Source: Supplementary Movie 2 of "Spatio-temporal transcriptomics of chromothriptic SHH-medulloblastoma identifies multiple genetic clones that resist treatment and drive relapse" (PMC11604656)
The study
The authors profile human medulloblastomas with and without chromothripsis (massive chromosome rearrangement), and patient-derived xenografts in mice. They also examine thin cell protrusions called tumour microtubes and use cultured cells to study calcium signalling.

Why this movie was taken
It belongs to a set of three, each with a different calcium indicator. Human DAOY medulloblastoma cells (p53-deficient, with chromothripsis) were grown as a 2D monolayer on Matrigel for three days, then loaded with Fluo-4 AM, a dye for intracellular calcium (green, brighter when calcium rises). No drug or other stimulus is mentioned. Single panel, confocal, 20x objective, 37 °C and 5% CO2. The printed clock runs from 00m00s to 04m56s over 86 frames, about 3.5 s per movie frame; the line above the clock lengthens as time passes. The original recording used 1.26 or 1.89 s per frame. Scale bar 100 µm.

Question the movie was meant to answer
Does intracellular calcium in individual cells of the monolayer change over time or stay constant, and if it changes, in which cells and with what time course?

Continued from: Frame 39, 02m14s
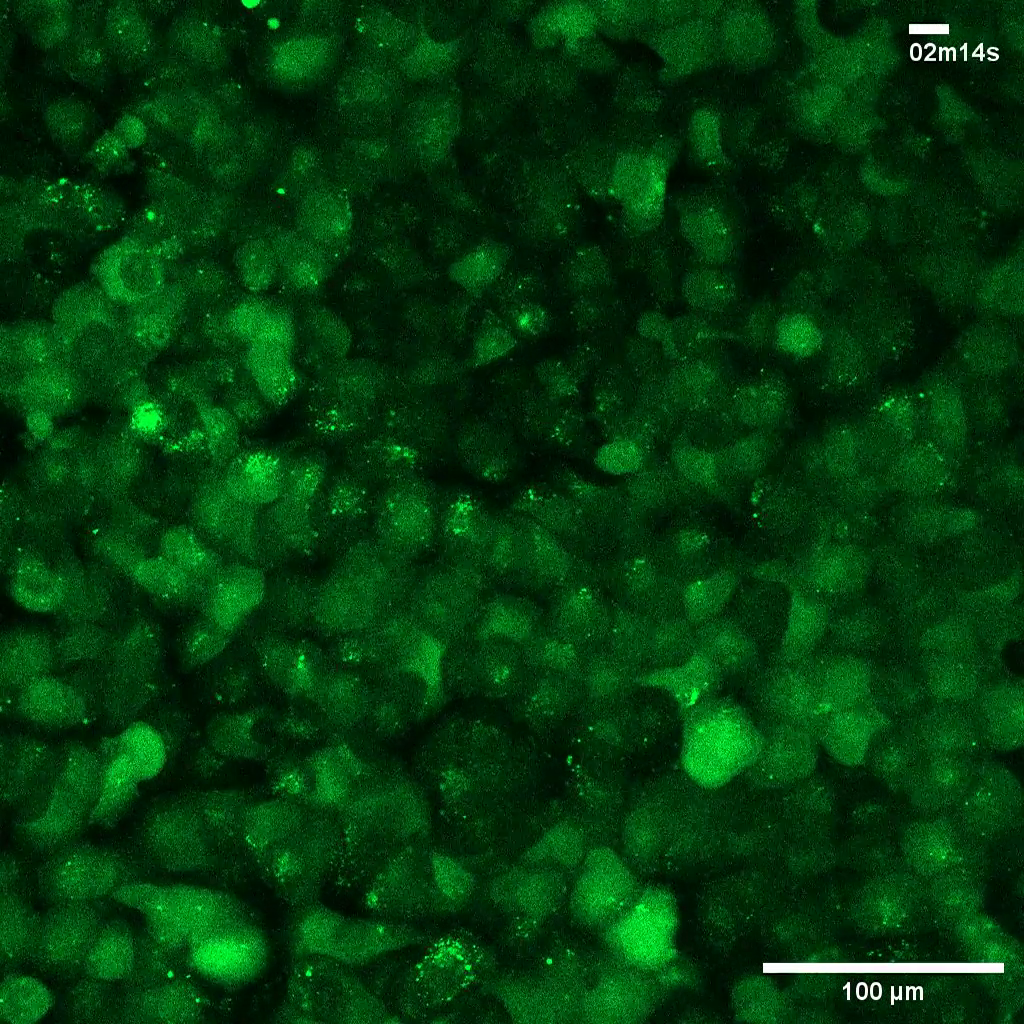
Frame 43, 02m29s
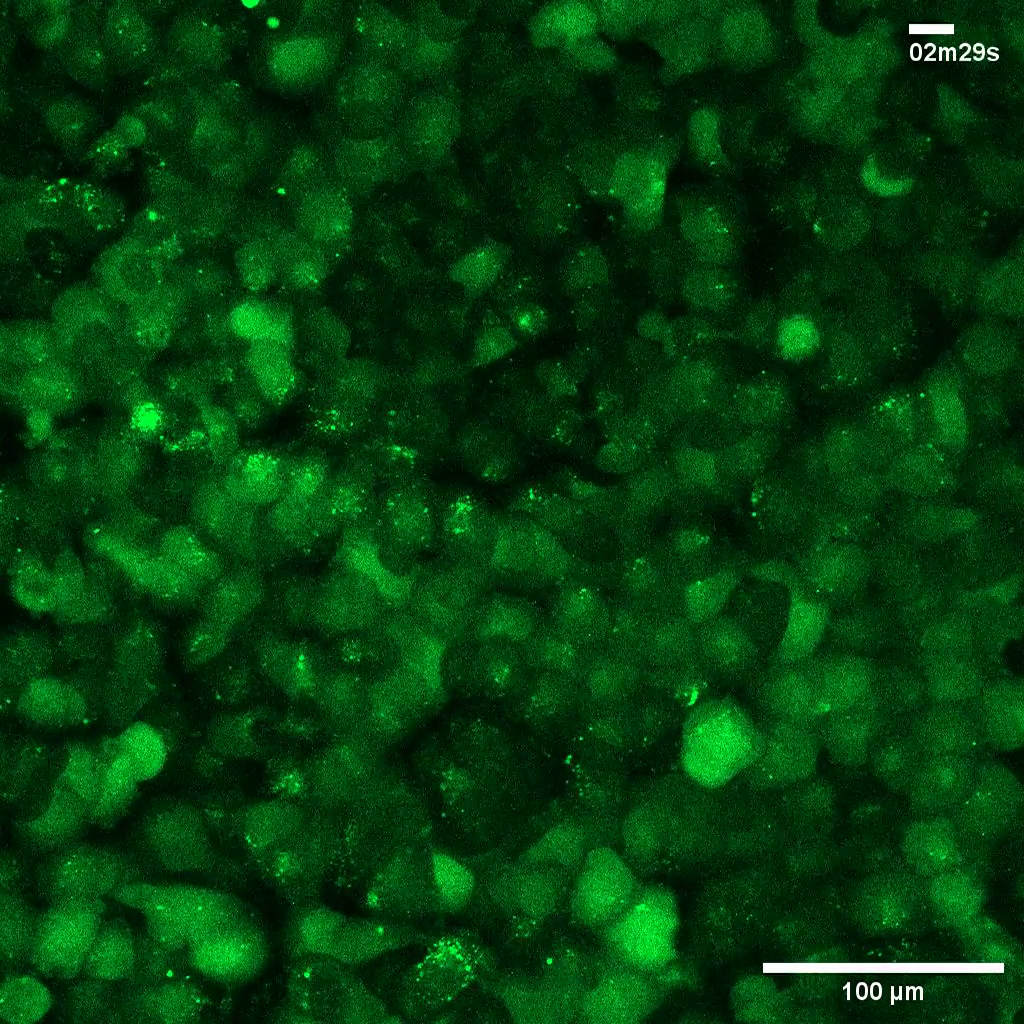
DAOY cells are still firing single-cell calcium transients, and one returns after a long pause. The elongated cell that fired at 17 s climbs through 134–137 s, peaks near 141 s and still holds more than half its rise at 149 s while its outline holds. Its early decline followed by a high shoulder resembles its first signal, so release, probably through IP3 receptors, or entry seems to continue against SERCA and plasma-membrane pumps after the peak.

The polygonal cell near it fades as this one rises, and the angular mid-sheet cell that signalled at 81–90 s brightens again only between 141 and 149 s. Quiet cells lie between them, so separate firing explains this as well as ATP signalling.

The oval cell by the gap returns to near baseline by 137–141 s and stays low. The tapered cell against the large bright cell loses its diffuse signal but keeps a bright punctum, again favouring trapped dye there. The round body that dimmed at 130 s is bright again by 137 s, so a brief lift out of focus explains its dip as well as a calcium change. A rounded cell attached to a broad, tapering cell dims towards 149 s, so part of its brightness was probably prolonged calcium elevation; the large bright cell remains steady.

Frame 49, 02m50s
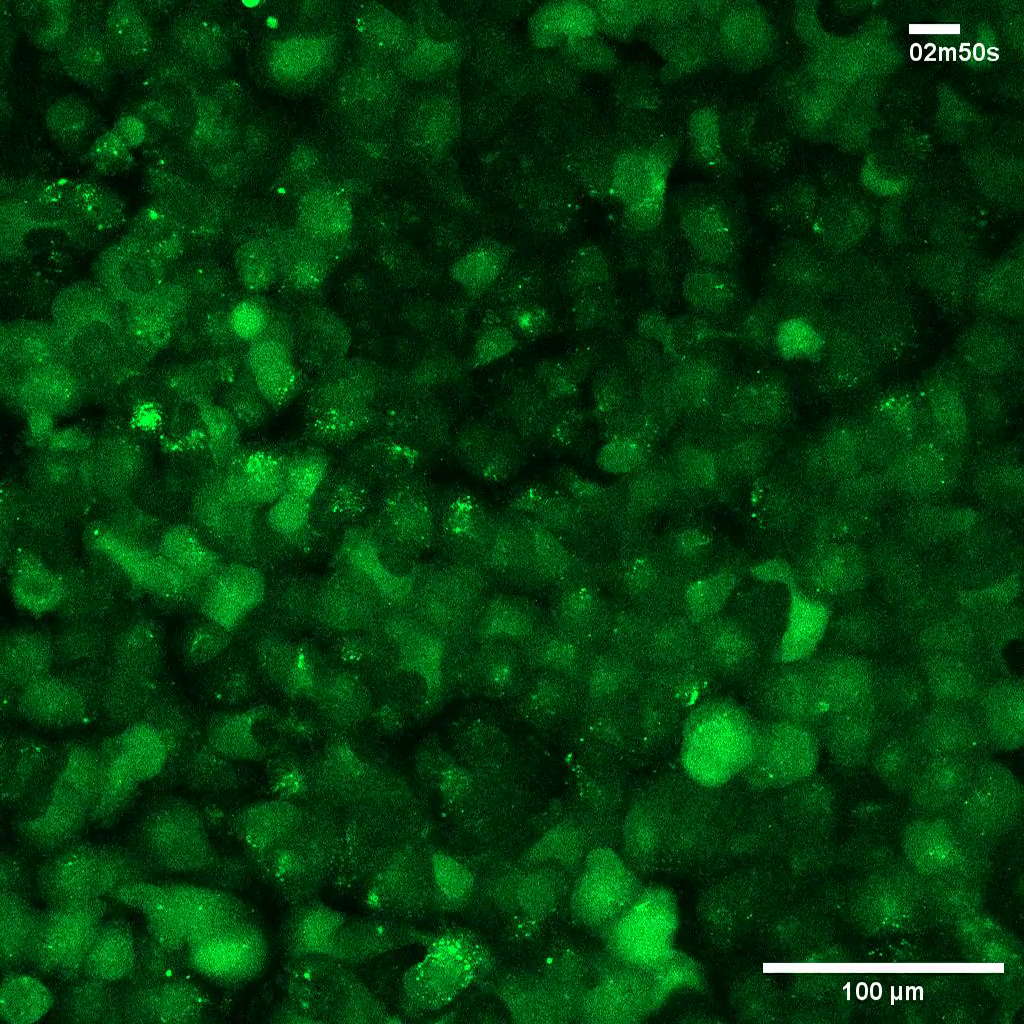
DAOY cells are still signalling on independent schedules, and the interval again shows both short and prolonged elevations. The round cell at the sheet's left edge rises by 154 s, peaks near 156 s and has largely recovered by 164 s, so its release must have stopped quickly while pumps cleared the calcium. The cell below it, already raised, barely responds, so contact alone does not pass the signal on.

By contrast, a tapered cell along a dark gap on the far side of the sheet has been climbing since about 149 s, peaks near 164 s and remains high at 170 s, its thin process visible too. Calcium has probably spread through its whole cytosol, with entry or continued release balancing clearance.

The elongated left-side cell never returns to rest after its 141 s peak: it holds about 150–164 s at a raised level, peaks a second time near 164 s, then fades. Its polygonal neighbour, already rising, becomes bright by 170 s for a third time. Their overlapping rises fit local ATP or gap-junction signalling, or chance. The round cell above the oval flares at 160–164 s and the oval rises only weakly by 170 s. A crescent-shaped cell elsewhere peaks near 156 s and dims, and no wave crosses the sheet.

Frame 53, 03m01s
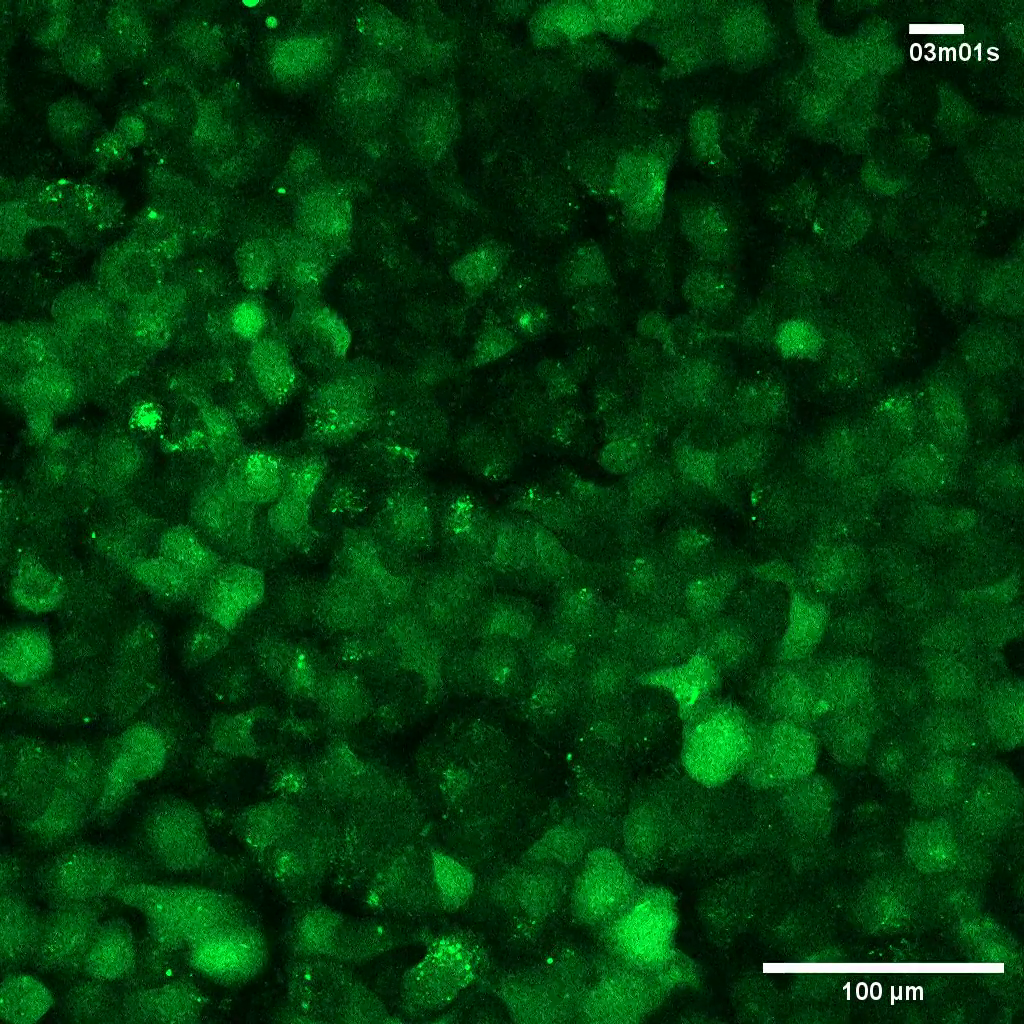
The tapered DAOY cell touching the large bright cell fires again, about a minute after its signal at 120 s, so it joins the oval, polygonal, elongated and left-edge cells as a repeat signaller. Its body shows little beyond the persistent punctum through 175 s and only a faint rise by 177 s, then body and pointed process are both bright by 181 s. Rapid filling of the whole cell suggests regenerative release, probably through IP3 receptors whose ER store had refilled, though calcium entry could also do it. The large neighbour stays steady.

Other cells start differently. The round left-edge cell climbs from about 175 s to become bright at 181 s, and a crescent-shaped cell near the bright round body rises by 177 s.

The tapered cell along the dark gap fades from 171–175 s, so its prolonged elevation was also a transient as clearance overtook supply. The elongated left-side cell declines while its polygonal neighbour stays high, showing that neighbours recover independently. The oval cell's weak rise of 170–175 s also subsides by 181 s. No wave crosses the sheet.

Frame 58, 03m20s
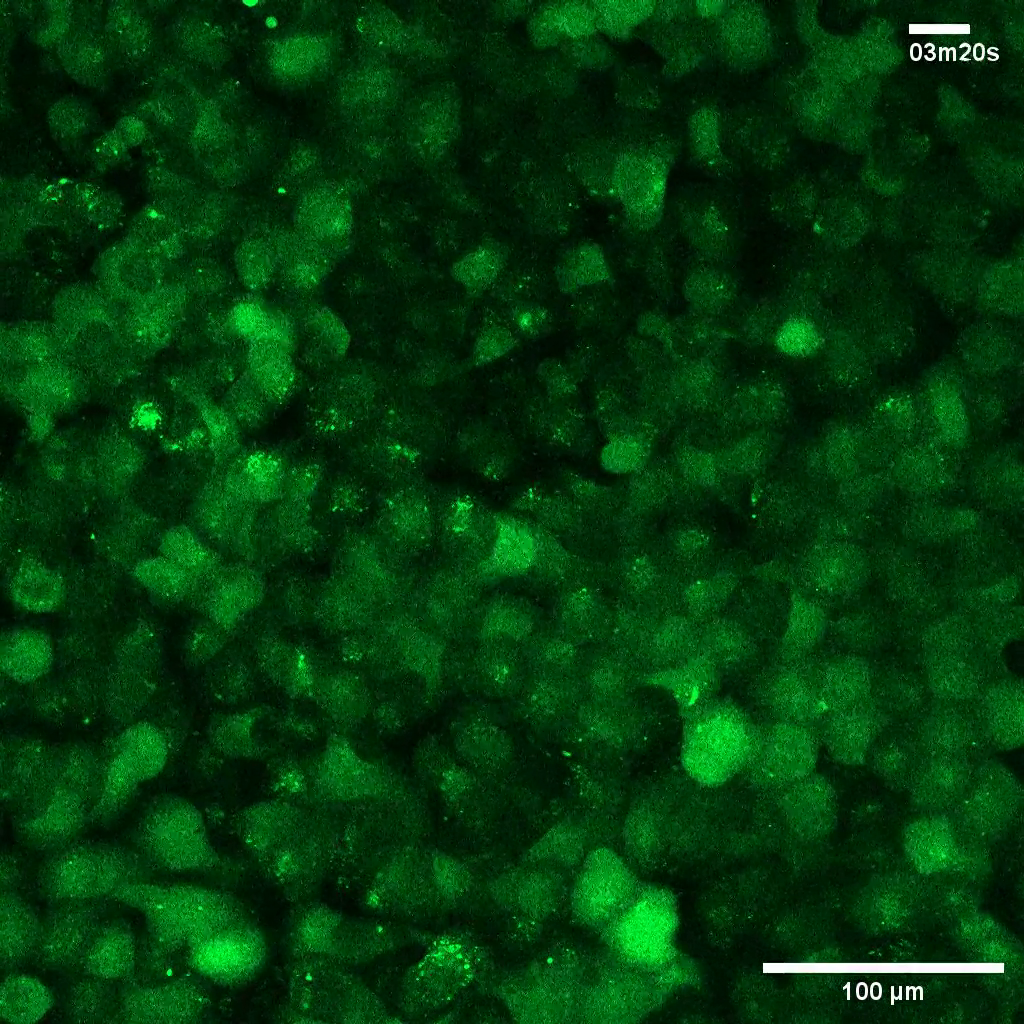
The oval DAOY cell beside the gap fires strongly again, about a minute after its 130 s spike and with only a weak rise near 170–175 s between, so its repetitive signalling had slowed rather than stopped. It rises slightly by 187 s, is bright at 189–190 s and has dropped sharply by 194 s, though it settles above baseline. This peak is far briefer than its first transient of about 25 s. The same cell can therefore vary both spacing and duration, perhaps because ER filling or IP3 level differs each time. No nearby cell clearly brightens just beforehand, which weakens the case that a neighbour must trigger it.

A separate four-sided cell, also active near 41 s, rises by 187 s, stays bright through 194 s and is declining at 200 s. A broad mid-sheet cell below the gap is part-raised from 187 s, then jumps to bright between 194 and 200 s, consistent with fast release through IP3 receptors or calcium entry after a slower start.

The tapered cell stays high until 194 s, then its body fades while its punctum remains, and a small angular cell low in the sheet also recovers between 194 and 200 s. Activity remains asynchronous.

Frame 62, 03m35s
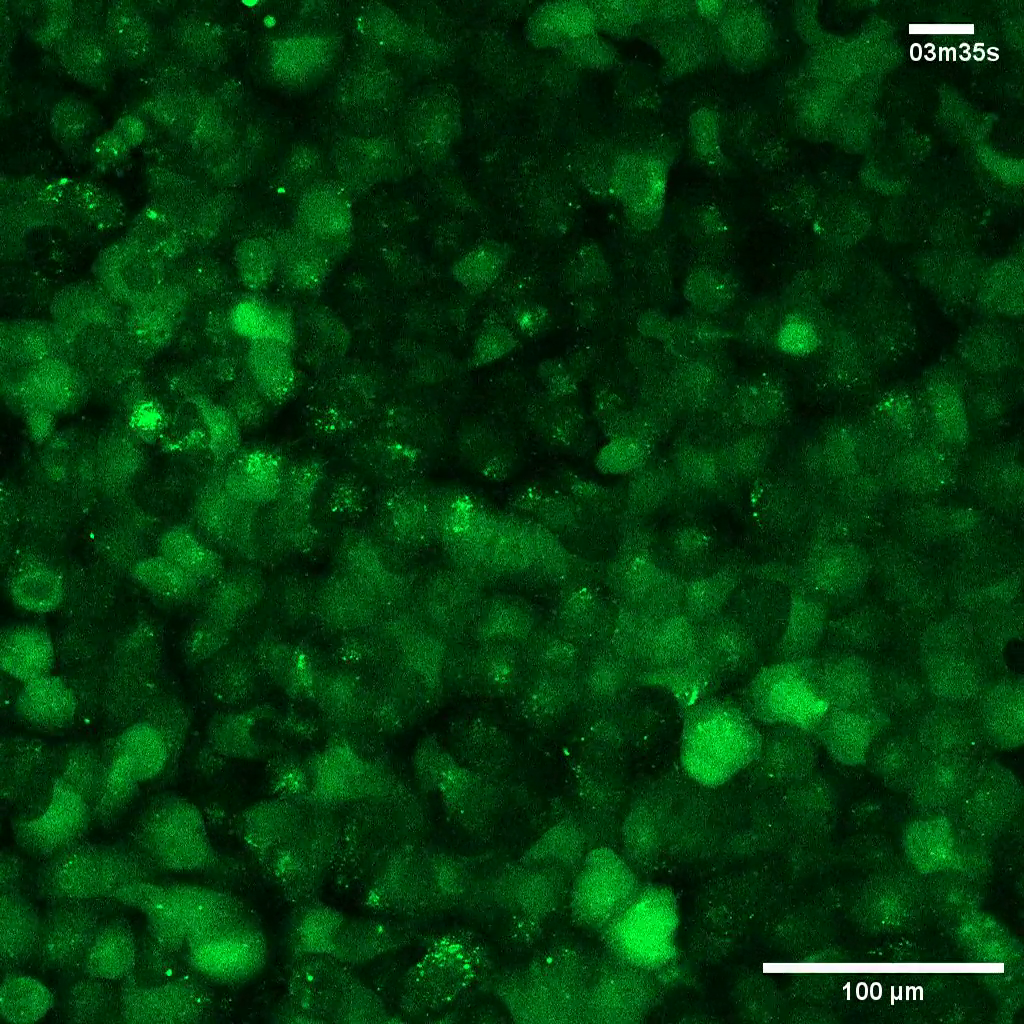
A DAOY cell next to the large bright cell, last active near 80 s, starts a strong calcium transient: it is near baseline at 206 s, clearly up at 211 s and brighter still at 215 s, filling its body and short tip. That fits fast release through IP3 receptors, or calcium entry. The rounder cell below it had already faded by 206 s, so the two signal in sequence rather than together, and the large cell stays steady.

The oval cell by the gap, still part-raised, spikes at 211 s and drops by 215 s, just after the round cell above it flares briefly at 206 s. This repeats the neighbour-first order of earlier episodes, so local ATP signalling regains some support, although the previous firing shows that a visible neighbour signal is not required.

The broad mid-sheet cell below the gap holds to 202 s and has lost more than half its rise by 215 s, so clearance takes over ten seconds to win. At the left edge, a cell brightens between 211 and 215 s under a round neighbour that was already high. No wave crosses the sheet.

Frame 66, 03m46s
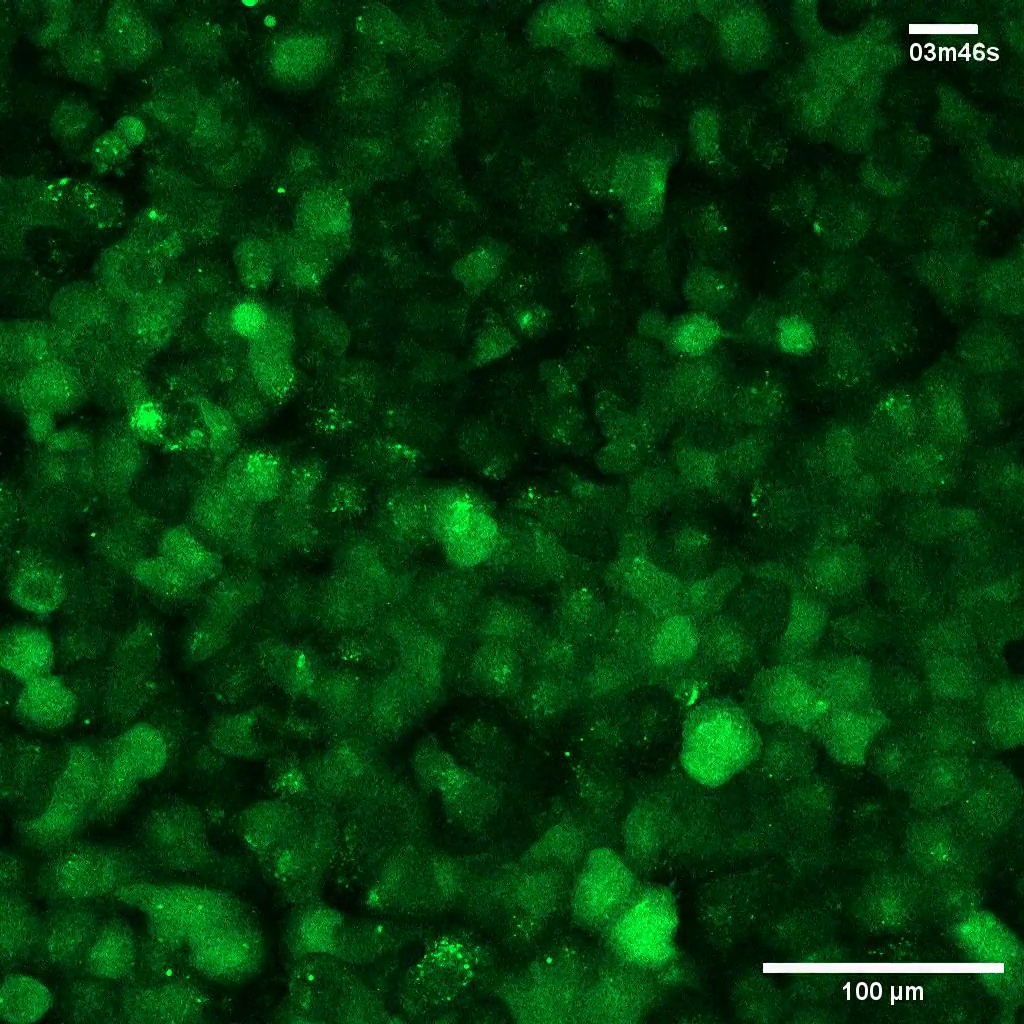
A rounded, puncta-bearing DAOY cell just below the gap is in its own calcium transient as the broad cell touching it recovers. Its body, already brightening at 215 s, climbs to a high level at 221–226 s, while the broad cell nears baseline by 221 s. A local ATP or gap-junction signal could link them, as could chance. Its puncta were present before the rise, which again fits trapped dye.

Another cell, whose thin process points towards the round cell lit since 90 s, rises faintly by 217 s, more by 221 s and is bright by 223 s. The base of the process brightens with the body, but the process fades from view within about 10 µm and cannot be followed to the round cell. It could be a tumour microtube, yet the round cell shows no preceding rise, so neither connection nor transfer is shown.

The cell beside the large bright one fades after 217 s, ending a transient of roughly 15–20 s as clearance overtakes supply, while a cell above the large one climbs to a peak near 223 s. The oval cell is still part-raised at 217 s and nears baseline by 223 s.

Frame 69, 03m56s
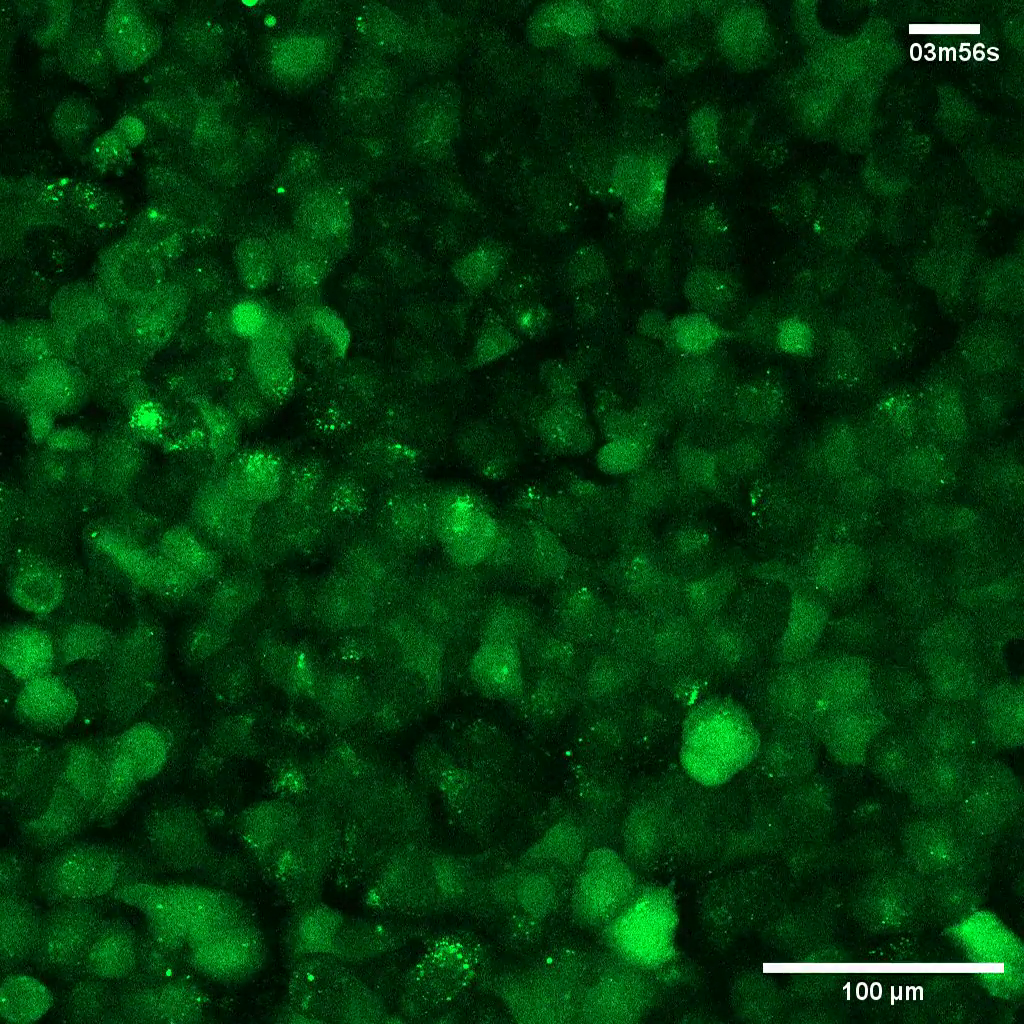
The far lower-edge DAOY cell fires a second time, climbing from about 221 s to become intense at 230–236 s, some 140 s after its first signal. The elongated left-side cell also begins another rise between 230 and 236 s. Repeat firing is therefore shared by several cells, as expected if IP3 receptors recover and SERCA refills the ER, though repeated calcium entry would look similar.

The oval cell beside the gap fires yet again, about 20 s after its last peak: it is still low at 230 s and bright by 234 s. A cell just across the narrow dark cleft brightens more modestly over the same seconds, while the round cell above stays dark. With no clear lead this time, shared ATP or coincidence fits better than a fixed neighbour-first order.

The crescent-shaped cell near the bright round body also switches on again, between 230 and 234 s, nearly a minute after its rise at 177 s. A mid-sheet cell rises from 226–230 s, while the cell above the large bright one nears baseline by 234 s. The puncta-bearing cell below the gap has only begun to dim by 236 s. The cell with the thin process and the round cell it points to both stay bright.

